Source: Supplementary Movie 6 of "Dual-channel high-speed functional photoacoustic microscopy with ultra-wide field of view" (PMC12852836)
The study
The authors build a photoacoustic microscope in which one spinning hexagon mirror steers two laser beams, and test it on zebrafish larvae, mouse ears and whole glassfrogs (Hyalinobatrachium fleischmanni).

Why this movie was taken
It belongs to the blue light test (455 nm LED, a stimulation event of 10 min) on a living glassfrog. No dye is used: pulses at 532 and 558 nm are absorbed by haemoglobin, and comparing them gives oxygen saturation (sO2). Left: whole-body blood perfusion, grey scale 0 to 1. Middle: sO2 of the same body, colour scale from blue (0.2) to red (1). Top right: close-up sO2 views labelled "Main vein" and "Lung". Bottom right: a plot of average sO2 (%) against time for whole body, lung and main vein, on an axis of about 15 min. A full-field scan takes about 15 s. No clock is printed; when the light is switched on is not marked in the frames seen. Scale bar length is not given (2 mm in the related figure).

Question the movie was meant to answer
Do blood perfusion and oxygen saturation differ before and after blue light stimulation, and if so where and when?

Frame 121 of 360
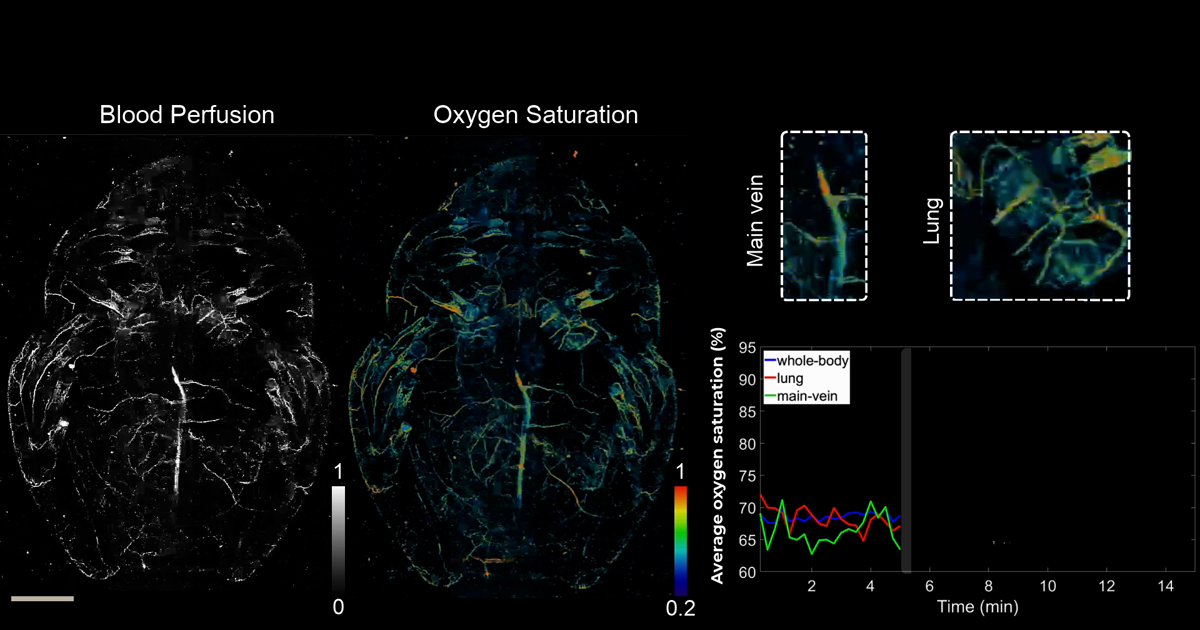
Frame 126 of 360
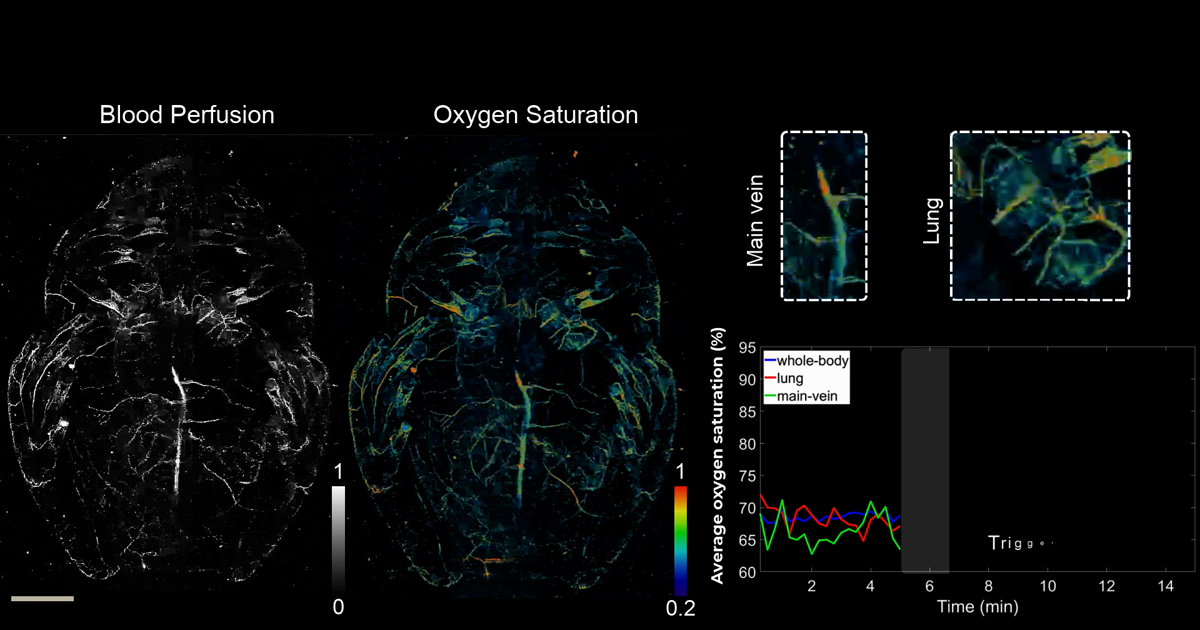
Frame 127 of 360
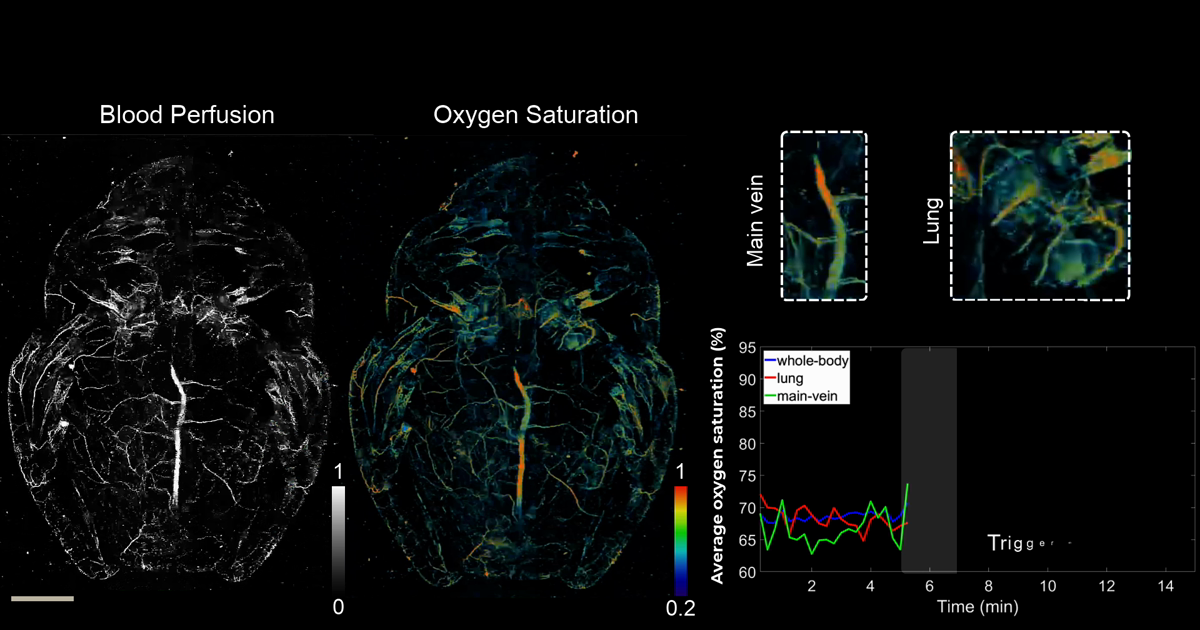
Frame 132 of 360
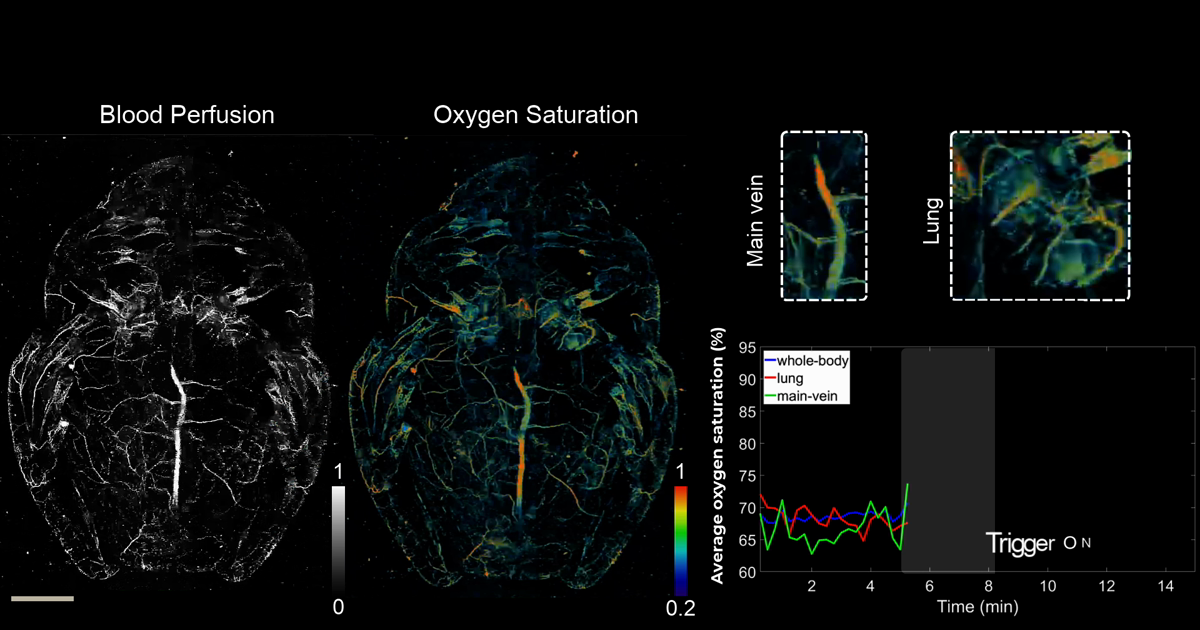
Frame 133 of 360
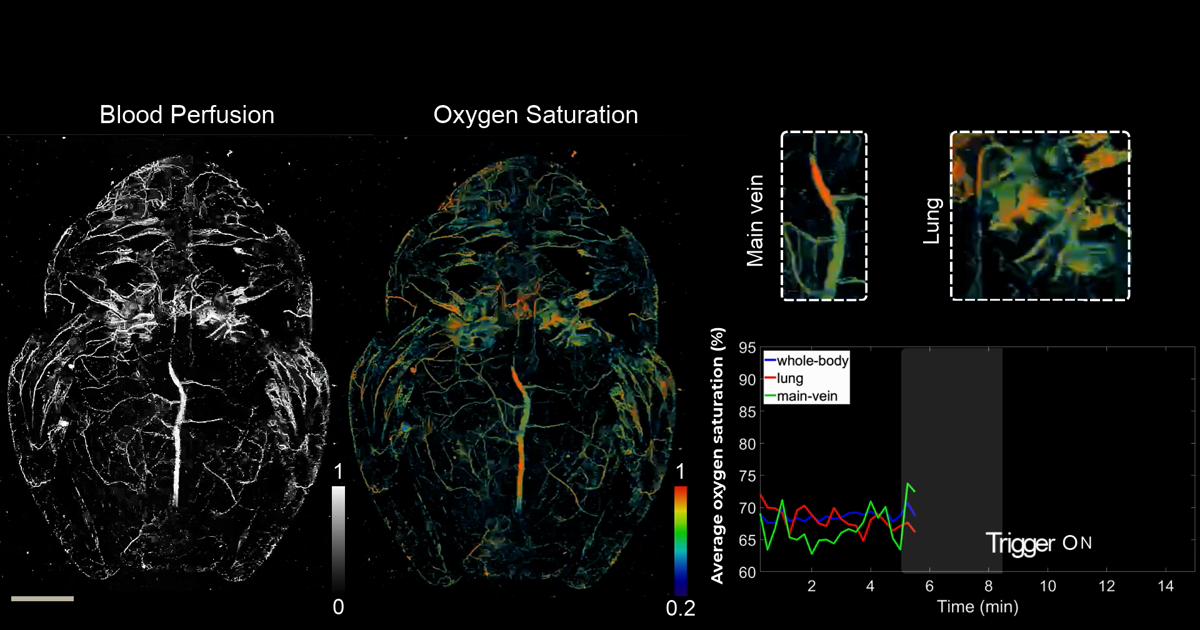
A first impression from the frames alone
Venous oxygen rises before the visible vessels fill. Seen: the first light scan (frame 121, plotted in 127) has a main-vein average near 74%, above its baseline maximum of about 71%, while the surface network is at its sparsest and the snout is nearly empty. In the next scan (127-132) the headward end and the tailward half of the vein are both very rich, although few side branches are visible. The trunk network fills only in the scan at frame 139, which gives about 82%. Established: reduced tissue extraction, uptake through frog skin, or arteriovenous bypass can each enrich venous return. Inference: simple recruitment of new superficial capillaries should show filling first or at the same time. Rich blood arriving first suggests a fast change in flow through vessels already open, a shunt, or deeper or pelvic drainage that is not imaged. One early point is thin evidence, because a rich headward end also appeared briefly in baseline.

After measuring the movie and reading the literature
Belly vein fills before its neighbouring vessels
In the one blue-light onset filmed (one glassfrog), the midline belly vein filled with oxygen-rich blood about 15-30 s before the small vessels beside it, while vessels around the pelvis and hindlimbs had already begun to fill.

One light onset in one frog was filmed, so repeatability, light as the cause and the route of the blood are all untested. No sham trigger or flow measurement exists.

A sleeping glassfrog stores most of its red cells in the liver, and the authors report that blue light releases them. The question was whether oxygen in the midline belly vein rises before the visible vessels fill.

The claim for the first light scan is weak. The printed 74% does belong to frame 121, but in that image only the headward end of the vein is clearly richer. The vein's lead over its neighbours lies within the baseline range.

The next scan, frame 127, is clear. All three thirds of the vein exceed their baseline oxygen range, although a middle stretch does not at finer scale. The vein leads neighbours in the same rows by more than in any of 20 baseline scans, and none of 122 off-vein tiles matches it in both brightness and oxygen. The neighbours catch up at frame 139, some 15-30 s later. The vein brightens and widens as it reddens, so one large vessel fills first; oxygen does not rise ahead of filling.

Three artefacts were checked. The stage reverses after every scan, so the snout cannot be compared in time with the vein; same-row comparison avoids this. Oxygen readings rise with brightness, yet at equal brightness the vein is enriched and the network is not. Equally clipped pixels elsewhere show no lead.

One result goes against the reader's broader picture. Vessels tailward of the vein are also rising in frame 127: pelvic midline oxygen is 44% of the way to its final level and hindlimb brightness 23%. The simplest reading is therefore ordinary early drainage from the hind body into its main collecting vein, with the belly wall refilling later. A hidden bypass stays possible, because hindlimb oxygen has barely moved and the vein's tail roots remain dim, but nothing shows one. Photographs in Fig. 6b, with a red vein and browner body together at 15 s, also fit ordinary return.

Fig. 6b appears to print the same scans and Fig. 6e plots the vein, without comment on order. Movie 5 has no light onset and shows no mirror-image order at sleep. Venous enrichment with raised flow is known in people. What remains is a modest timing detail in a single event.

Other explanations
1. Unimaged route (deep drainage or artery-to-vein bypass). For: vein richer than hindlimb vessels in scan 22; belly vessels already open in the dark are not brighter (133 against 142+/-21) and their sO2 is 1 s.d. up. Against: pelvic inflow is visible at the same time; nothing shows the route. 0.2.
2. Scan-time skew alone. For: alternating raster in both movies, slow axis head-tail (Fig. 1e). Against: lead holds within rows. 0.07; it does remove the snout evidence.
3. Signal-to-noise, clipping or detection limit. For: sO2 rises with brightness within scans; images are upsampled by a network (Fig. 2); raw data unavailable. Against: brightness- and clipping-matched tests. 0.1.
4. Baseline excursion or movement at light-on. For: headward end brightened in scans 15-16; no sham. It suffices for scan 21. Against for scan 22: 0 of 20 baseline scans reach its lead and the rise is sustained. 0.05 for scan 22.
5. Backflow from the liver end. For: headward end rich first in scan 21. Against: by the inferred scan order that end was imaged last in scan 21; normal flow is headward. 0.08, untestable.

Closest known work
PMC12852836 (opened) is nearest: same event; reports the vein sO2 rise and red-cell release, and Fig. 6b shows the early red vein. Left as new: only the measured lead over row-matched belly vessels, in one event. 
PMC3765712 (opened by passages): human leg after cuff release; venous saturation first falls (about 10-12 s) and then overshoots by about 17 points because extraction drops. Same: venous enrichment with raised flow. Differs: no cell reservoir, no small-vessel order. 
PMC13570341 (opened by passages): anaesthetised Xenopus, little arteriovenous oxygen difference; makes rich venous blood plausible; no light or time order. 
Taboada et al. 2022 on glassfrog liver storage could not be opened (my guessed id), so it is not tested. Searches found no paper on vessel order at glassfrog arousal; only the open collection was reached.

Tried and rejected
Trace paired with another scan: rejected. Whole-vein enrichment in frame 121: not supported. Snout lag as evidence: dropped, scan-time skew. My first draft favoured an unimaged route and said no pelvic source was seen; the added test of tailward rows showed pelvic and hindlimb filling in scan 22, so that was lowered from about 0.5 to 0.2. Brightness-driven sO2: rejected by matched bins. Clipping: rejected by equally clipped pixels. Mirror order at sleep: not found. First band test failed numerically, repeated.

